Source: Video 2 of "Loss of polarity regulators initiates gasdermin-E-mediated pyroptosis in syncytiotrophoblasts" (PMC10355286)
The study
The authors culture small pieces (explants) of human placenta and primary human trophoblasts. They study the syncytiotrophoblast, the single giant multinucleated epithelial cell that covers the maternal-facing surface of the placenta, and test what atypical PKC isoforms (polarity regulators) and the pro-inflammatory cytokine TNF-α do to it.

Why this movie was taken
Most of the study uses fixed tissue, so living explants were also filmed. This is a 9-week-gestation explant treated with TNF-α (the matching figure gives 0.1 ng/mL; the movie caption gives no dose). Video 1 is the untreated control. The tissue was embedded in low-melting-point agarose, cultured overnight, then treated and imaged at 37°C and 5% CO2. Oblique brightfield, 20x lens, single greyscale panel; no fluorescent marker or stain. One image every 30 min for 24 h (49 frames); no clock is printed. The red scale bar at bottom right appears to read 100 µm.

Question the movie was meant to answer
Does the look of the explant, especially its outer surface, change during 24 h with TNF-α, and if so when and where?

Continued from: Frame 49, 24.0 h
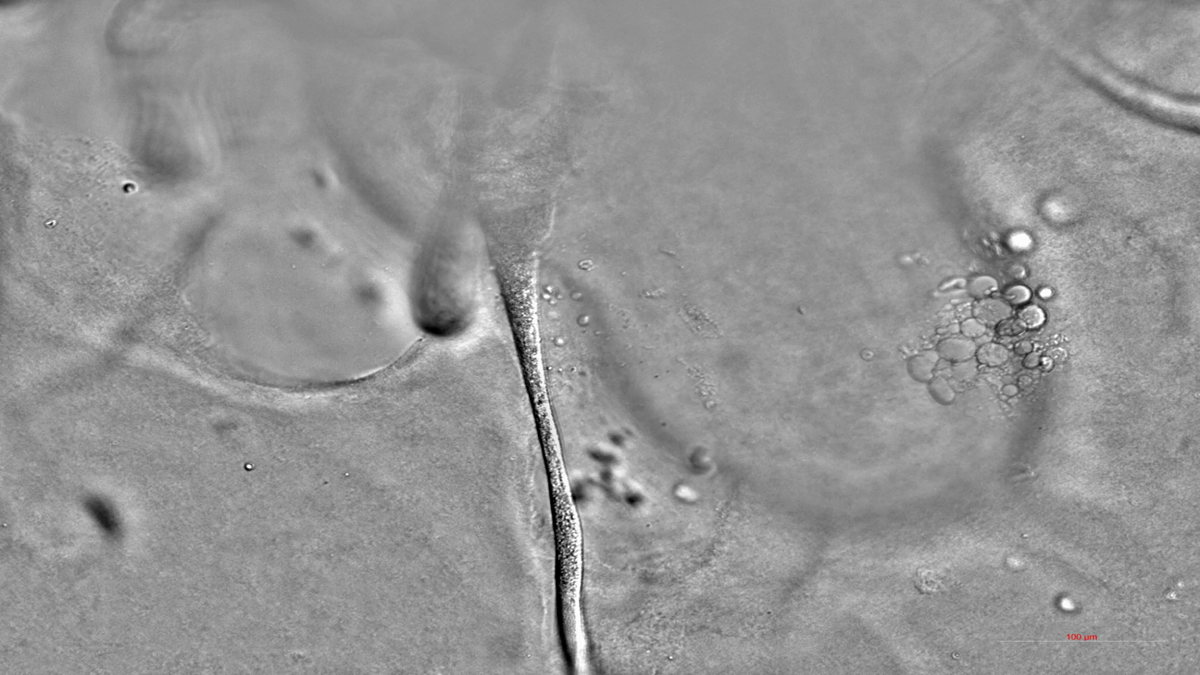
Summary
A villus depends on its syncytiotrophoblast, a single multinucleated cell whose microvillous surface handles exchange, hormone secretion and barrier function. Because this cell has no lateral junctions and is renewed only by cytotrophoblast fusion, local injury threatens a shared cytoplasm. At 0 h its rim looked continuous, with a probable syncytial sprout at the tip. The villus tip drew back about 20 µm in the gel between about 1 and 3 h, paused, then withdrew a further 20 µm from about 6.5 to 13 h. Its surface showed no structural response through 7 h. From 9–10.5 h, bodies gathered beside one upper stretch of rim and changed form repeatedly until about 19 h. From 20 h rounded vesicles accumulated there, tightly packed over roughly 100 µm by 23–24 h. Some of these vesicles changed place along the villus, so swollen or dying cells, or blebs already set free, are at least as likely as blebs still attached to the syncytium. The villus kept its overall outline without collapsing.

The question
Partly. The explant's appearance does change: short-lived changes begin around 9–10.5 h, and a sustained build-up of vesicles begins around 20 h and is established by about 23 h. It is mainly on the upper side of the large villus; loose material is also visible between stalk and villus from about 9.5 h, with round bodies there from 23 h. The frames at 0, 7.0, 12.0, 17.5 and 24.0 h show the sequence. Changing focus revealed part of the build-up between about 19.5 and 22.5 h, and late defocus leaves the rim and sprout unjudgeable, so a breach or wider damage could be missed. Microvilli and attachment to the syncytium are unresolved. The untreated control movie shows no such vesicle pile on its visible rim over 24 h, which fits a TNF-α effect. However, it has a single rounded body about 30 µm wide on its rim from the start, its villus also shifts in the gel, and part of it leaves view. One explant of each cannot settle the cause.

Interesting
First, vesicles build up where bodies had come and gone for hours. I am moderately confident that the site is special, less so that the vesicles are syncytial. A locally weak apical cortex could blister there, or damage could attract cells: maternal macrophages are known to adhere to damaged sites on first-trimester villi and to be loaded with lipid droplets (PMC8566952). Live membrane and F-actin dyes, propidium iodide and z-stacks would test continuity and lysis; staining the same site for aPKC and ezrin would test polarity loss.

Second, several bodies are clearly not part of the syncytium. The sprout's dark companion and a free granular cluster stayed fixed in the gel, the first while the villus withdrew from it; late vesicles and elongated bodies moved by tens of micrometres. They could be macrophages, dying cells or debris; my confidence in any one is low. Live CD14 or CD45 labelling, a caspase reporter and imaging every 1–2 min would separate migration, death and drift.

Third, the two-step retraction of about 40 µm could reflect stromal contraction or fluid loss, though settling in agarose is at least as likely and the control villus also shifts. Beads in the gel, vehicle-treated explants and a myosin inhibitor would distinguish these.

